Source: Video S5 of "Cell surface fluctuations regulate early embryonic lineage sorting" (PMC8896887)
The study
The authors ask what mechanical properties of cells take part in the physical separation of two lineages in the mouse blastocyst, epiblast (EPI) and primitive endoderm (PrE). They dissociate inner cell masses and image single precursor cells of each lineage.

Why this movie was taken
It is the PrE-precursor (pPrE) example, without added FGF2, to set beside an EPI-precursor cell. One cell from an E3.75 mTmG+/- PdgfraH2B-GFP/+ embryo sits on a poly-D-lysine-coated dish. Left: bright field. Right: fluorescence, with the PrE reporter Pdgfra-H2B-GFP in the nucleus (green) and the plasma membrane in white (most likely the mTmG tdTomato signal; a membrane dye is used in some of the paper's stills). Single confocal section through the middle of the cell, every 10 s for 5 min; clock in min:s. Scale bar 5 µm.

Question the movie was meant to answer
How does the outline of a single pPrE cell behave over five minutes, and what form do any changes take?

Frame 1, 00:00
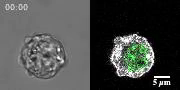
This cell is a primitive endoderm precursor, committed enough to express the Pdgfra-H2B-GFP reporter in its nucleus, but removed from the inner cell mass where it would be sorting away from epiblast precursors. With no neighbours to adhere to, its outline depends mainly on its own mechanics. In animal cells generally, a thin actomyosin cortex, tethered to the plasma membrane by linkers such as ERM proteins, pulls the cell round against internal pressure. Where the cortex tears or the tethers fail, pressure can push the membrane out as a bleb, which a newly assembled cortex then pulls back (PMC3989058). The movie tests how steady this balance is over five minutes, since differences in surface behaviour might help the two lineages separate.

At the start the cell is rounded and unspread, about 14 µm across, so cortical tension probably dominates over adhesion to the polylysine. The nucleus sits off-centre, and the wider cytoplasm opposite it is rich in membrane signal, probably including internal vesicles. On that side the surface carries two small bulges, the clearer one also visible in bright field. The margin beside the nucleus is smooth in the membrane section, although bright field shows a low corner there. Any of these could be blebs, but one frame cannot show whether they are growing, retracting or stable.

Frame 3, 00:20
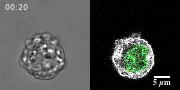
The cell's surface is not at rest: it pushes out a new bulge in one place while an older one sinks back. Within ten seconds a rounded bulge about 2 µm wide rises from margin that had been nearly flush, close to the existing bulge on the vesicle-rich side, and it is still out at 00:20, visible in bright field too. Such quick, rounded growth fits a bleb, in which membrane probably detaches locally from the cortex and pressure fills it with cytoplasm; actin-driven protrusions are usually slower or thinner. The bulge's weak membrane signal may mean that it lies partly outside the confocal section.

The other bulge, on the far end of the same side, still projects at 00:10 but is largely flattened by 00:20, as expected if rebuilt cortex is pulling it in. This strengthens the earlier suspicion of blebs. The rest of the cell stays round, so the weak points are probably local; neither cortex nor myosin is labelled here.

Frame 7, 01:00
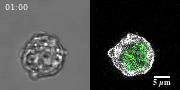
The cell keeps blebbing, with sites closing as others open, so the imbalance between pressure and cortex is recurrent and moves around the surface. The bulge seen at 00:20 shrinks by 00:30 and is nearly gone by 00:40. Its neighbour, out since the start, sinks over the same steps, so at 00:40 the membrane section is almost perfectly round, its smoothest so far. By 00:30 another bulge has appeared in bright field on the lower margin; it persists to 01:00 but is missing from the membrane signal, so it probably lies outside the confocal section.

The clearest bleb emerges on the vesicle-rich side between 00:40 and 00:50 and still projects about 2 µm at 01:00. Its continuous membrane rim encloses a dim interior, as expected if fluid cytoplasm enters ahead of most vesicles. A smaller bulge also forms near the retracted site, perhaps because the cortex there remains weak.

A small bright-field projection beside the nucleus at 01:00 suggests that weak points are not confined to the vesicle-rich side. The cell body stays compact throughout, so these failures remain local.

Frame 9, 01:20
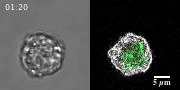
The cell draws in one bleb while others stay out, and retraction is slower than expansion. The lower bleb seen in bright field, out since 00:30, shrinks by 01:10 and by 01:20 is only a low swelling. Blebs here rise within about one 10 s step, but this one takes about 20 s to subside. That asymmetry fits pressure-driven inflation followed by actin reassembly and myosin contraction under the bare membrane, though neither protein is labelled. The small projection beside the nucleus loses its sharp outline but spreads into a broader, fainter bulge, so it may have widened rather than retracted.

The bleb on the vesicle-rich side still stands about 1.5 µm out at 01:20, but its neck is less pinched and its once-dim interior contains membrane signal. Vesicles may have followed the cytoplasm in, or the membrane may be folding as it begins to retract. Unequal timing between sites suggests that each patch of cortex repairs itself largely independently.

The reporter-bearing nuclear section narrows from about 8.5 to 7.8 µm between 01:00 and 01:20 while the body narrows much less, so the nucleus has probably shifted relative to the section.

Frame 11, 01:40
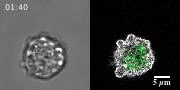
The cell turns to its most vigorous blebbing so far, with several patches of surface giving way almost together. The old bleb on the vesicle-rich side becomes shorter and ragged by 01:30 and is gone from the section by 01:40, after about 50 s. As it subsides, a rounded bleb rises farther along the same side by 01:30 and grows to about 3 µm across by 01:40. Its dim interior gains membrane signal, suggesting that vesicles or folded membrane follow the first cytoplasm.

Between 01:30 and 01:40, one more bleb appears on the vesicle-rich side, a low bulge present there since 01:00 sharpens into a rimmed bleb, and a small bulge forms beside the nucleus, where the section had been smooth. Failure is therefore not restricted to one side. Fine wisps a few micrometres from the retracted site match a small new projection in bright field, so another bleb is probably starting there, mostly outside the section.

Such clustering qualifies the earlier idea of largely independent sites: a cell-wide rise in contractility or pressure could trigger several weak patches at once. Movement of the cell through one section could also bring blebs into view, however, and the cell slides nearly 1 µm during this step.

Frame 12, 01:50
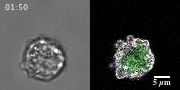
The burst of blebbing reaches its widest extent: the cell holds bulges out at five sites, and only the largest bleb clearly starts to recover. Its tip has hardly pulled in, standing just under 2 µm beyond the body, but its neck has gone and membrane signal fills it, so it merges with the cell body. The bleb at 01:20 also lost its neck before its tip retracted. The two upper blebs on the vesicle-rich side had crisp rims at 01:40; the topmost is now narrower and its neighbour ragged, yet both project about as far as before. Reassembling cortex may therefore crumple the excess membrane before it shortens a bleb, though cortex is not labelled. The bulge beside the nucleus persists as a smooth corner.

The wisps seen at 01:40 become a distinct faint patch on a bulge that also grows in bright field. It lies about 3 µm along the surface from the bleb that retracted by 01:40, so it is probably a fresh failure of neighbouring cortex. Its later growth means the sites do not rise in strict unison, which weakens the case for one cell-wide trigger.

The internal granules change more in this step than in any earlier one, so the cell may have rolled or the focus shifted, and some change in bleb outline could follow from that.

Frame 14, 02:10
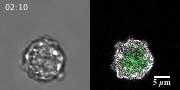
The cell now turns to recovery, slowly and unevenly, and a new bleb opens before repair is complete. The topmost bleb on the vesicle-rich side sinks to a ragged edge by 02:00 and a few wisps by 02:10. The large bleb, now a low corner, and the faint bulge beside it each pull in from just under 2 µm to about 1.5 µm. Their upper neighbour and the corner beside the nucleus keep most of their height, although the corner blunts. Losing only about a fifth of its height in 20 s, the large bleb retracts far more slowly than it rose, which again fits slow pulling by rebuilt actomyosin.

Meanwhile, a bulge near the nucleus is faint in bright field at 02:00 and distinct, about 2 µm across, at 02:10. The membrane channel shows no matching bulge, so it probably lies outside the section. A local failure during general retraction suggests that any cell-wide rise in pressure or contractility is not the only trigger; local cortical weakness probably matters too.

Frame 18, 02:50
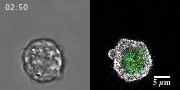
The cell finishes repairing most of the burst, then yields again on the vesicle-rich side, so blebbing continues as a cycle rather than a single burst. The low corner left at the lower end of that side, and the faint bulge beside it, round off by 02:40, about a minute after the burst. In bright field the bulge near the nucleus holds until 02:30 and is only a low swelling by 02:50, while a second, fainter bulge comes and goes beside the upper nucleus. Such slow declines again suggest contraction of rebuilt cortex.

At the upper end of the vesicle-rich side, a broad bulge rises between 02:20 and 02:30, at or beside a patch whose earlier bleb had not yet flattened, and it is lower by 02:50. A patch that yields again before repair is complete probably has weak cortex or attachment. Membrane signal fills the bulge from its first appearance, so it may be a wide bleb that vesicles entered quickly, or a bulge of still-attached cortex.

The newest site is clearer: a small, speckled bud at 02:40 becomes a crisp sphere about 2 µm across by 02:50. It lies close to where the first large bleb rose at 00:50. Its narrow neck and thin membrane rim fit pressure inflating membrane through a small cortical defect, although some of the apparent growth could be movement into the section.

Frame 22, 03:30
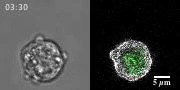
The cell repairs its in-section blebs while a second cluster opens elsewhere. The crisp sphere on the vesicle-rich side first loses its narrow neck, by 03:00, then gains membrane signal inside, and by 03:30 is a shorter cone merging with the body. This is the third bleb to broaden at its base before its tip retracts, so cytoplasm and vesicles probably enter through a widening opening while new cortex forms at the rim. The broad bulge next to it flattens into a smooth arc, probably drawn in by cortical tension.

In bright field, small bulges appear at the top and lower margins by 03:00, and the top one enlarges by 03:10. Another beside the nucleus starts as a nub at 03:20 and is larger by 03:30, when the lower margin carries a second. The membrane channel shows none of them clearly. Faint haze lies just outside the outline at the top one and, by 03:30, at the one beside the nucleus, as expected for blebs mostly above or below the section. Their staggered starts favour local cortical weakness over a single cell-wide trigger.

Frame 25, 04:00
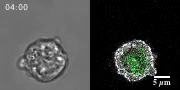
The cell is still blebbing, closing its second cluster while weak points open elsewhere, including on the nuclear side. In bright field, the top bulge and those on the lower margin sink from 03:40, and the one beside the nucleus subsides by 04:00. A new bulge about 2 µm wide appears within one step at 03:50 on the vesicle-rich side, and another by 04:00 on the upper nuclear side. The large granules keep their places, so rotation of the cell is an unlikely explanation.

In the membrane channel, the old cone blunts and joins a smooth arc by 03:50, about a minute after it formed. A shoulder appears beside the nucleus at 03:40 and inflates by 03:50 into a rimmed, dim bleb. Its base broadens by 04:00 while its tip stays out, again suggesting that a wider opening precedes retraction.

Bright field shows no clear match for this bleb, so the channels probably sample different depths, and simultaneous bleb counts remain uncertain.

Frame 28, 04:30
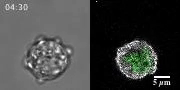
The cell pulls in its in-section bleb while a new set opens on other parts of its surface, so blebbing continues although the section grows smoother. The rimmed bleb beside the nucleus first widens into a filled, pointed corner by 04:10, with its tip still about 1.5 µm out. It then blunts, and by 04:30 it is a low corner at little more than half that height, about 40 s after it inflated. This again fits a widening base preceding tip retraction, probably driven by rebuilt actomyosin. A small, low corner on the vesicle-rich side is sharpest at 04:20.

In bright field, the bulge on the vesicle-rich side holds until 04:10, then sinks to a low swelling. Meanwhile one rises at the top by 04:10, another about 2 µm wide on the nuclear side within one step at 04:20, and a small one on the lower margin by 04:30. The upper nuclear bulge merely persists. These have no clear counterparts in the membrane channel, so they probably lie outside the section.

The granule pattern shifts no more than in most other steps, so rotation or refocusing is unlikely to explain all of these bulges, and the staggered starts favour local cortical failure.

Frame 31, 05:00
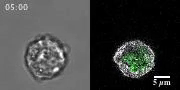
The cell ends the movie mostly in repair, with one weak point still open on the vesicle-rich side. In bright field, the small bulge on the lower margin sharpens into a pointed projection by 04:40, then blunts from 04:50, and the corner on the vesicle-rich side smooths. The bulge on the nuclear side remains clear at 04:50 and fades to a faint swelling by 05:00, though part of that fading could be defocus. The top remains bumpy but low. This again fits slow retraction by rebuilt actomyosin.

In the membrane section, the last corner beside the nucleus flattens by 04:40, leaving the outline almost as round as at 00:40. A low bulge then grows on the vesicle-rich side, becomes a pointed cone by 04:50 and persists. Its broad base and membrane-filled interior suggest a shallow bleb or one entering the section late. The nucleus has a notch on that side, filled by membrane-rich cytoplasm, which may be a real fold or the section cutting an irregular nucleus.

The calmer outline need not mean lasting stability, because the equally smooth outline at 00:40 preceded a new bleb within 10 s. Over five minutes, this pPrE cell keeps a round body while repeatedly forming short-lived, local blebs. Whether EPI precursors differ cannot be judged from this cell alone.

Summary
This primitive endoderm precursor keeps a round body about 13 µm across while its surface repeatedly yields and repairs; its section narrows from about 14 to 12.5 µm with little change in the bright-field outline. In other animal cells, blebs form when pressure pushes membrane off a weakened actomyosin cortex, and rebuilt cortex then pulls it back (PMC3989058), with expansion taking about 10–30 s and retraction 1–2 min (PMC4632591). The outline here fits that cycle, although actin, myosin and pressure are not measured. Bulges about 2–3 µm wide often appear within one or two 10 s steps and take roughly 20–60 s to subside.

The first clear cycle runs from 00:10 to 00:40, when the section is almost perfectly round, and another bleb emerges by 00:50. While that bleb is still closing, several sites bulge by 01:40; five are out at 01:50, and most take until about 02:40 to subside. A broad bulge at 02:30 and a crisp spherical bleb at 02:50 follow on the same side; the sphere is a blunt cone by 03:30, when a second cluster shows in bright field. Further bulges open until 04:30. By 05:00 the cell is calmer, with a shallow cone remaining on the vesicle-rich side. The Pdgfra reporter remains nuclear throughout, although the nuclear section narrows between 01:00 and 02:10 from about 8.5 to 7.2 µm, probably because the nucleus shifts relative to the section.

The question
The outline of this pPrE cell is persistently unstable: local, rounded, short-lived bulges come and go while the body stays compact. The movie answers the descriptive question clearly for this cell. New bulges show at 00:10, 00:50, 01:40, 02:30–02:50, 03:00–03:30 and 03:50, with the smoothest section outlines at 00:40 and 04:40 and the roughest at 01:50 and 02:40. Fast rise, slower retraction and round, thin-rimmed shapes make blebbing the best reading.

It answers the mechanism only partly. Many bright-field bulges lack a clear match in the membrane section, so counts and some lifetimes are uncertain. One cell cannot show that the behaviour is typical of pPrE, differs from EPI or drives sorting. Measured the same way in companion films, one reporter-negative cell's outline fluctuates about half as much (2.7% against 4.9% of mean radius), but another blebs about as much as this one (5.1%). Their frames do not state treatment, so lineage cannot be separated from FGF2 here.

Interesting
1. Several blebs lose their neck and fill with membrane signal before the tip retracts (01:20–01:50, 03:00–03:30, 04:00–04:10). The cortical opening may widen as cortex rebuilds at the rim. Confidence is moderate, because drift through one section could mimic it. Fast volumetric imaging of membrane, F-actin and myosin would test this.

2. Blebs sometimes cluster, most clearly at 01:40–01:50. A cell-wide pulse of contractility or pressure could trigger several weak sites; the staggered starts within that burst and near 03:00–03:30 argue against this as the only trigger. Confidence is low, because the cell also slid and its granule pattern changed most at 01:40–01:50. Longer volumetric movies with a RhoA-activity or myosin reporter, compared against randomised bleb timings, would test it.

3. In the membrane section, most blebs arise on the vesicle-rich side, away from the nucleus, and some patches yield again: the sphere at 02:50 lies close to the 00:50 bleb, and the upper patch that bulged at 01:40 bulges more broadly at 02:30. Membrane–cortex attachment may be weaker there, or the nucleus may limit cytoplasmic flow elsewhere. Confidence is low, as bright-field bulges also appear on the nuclear side. Mapping blebs over the whole surface alongside phospho-ERM, then strengthening attachment with active ezrin, would test this.

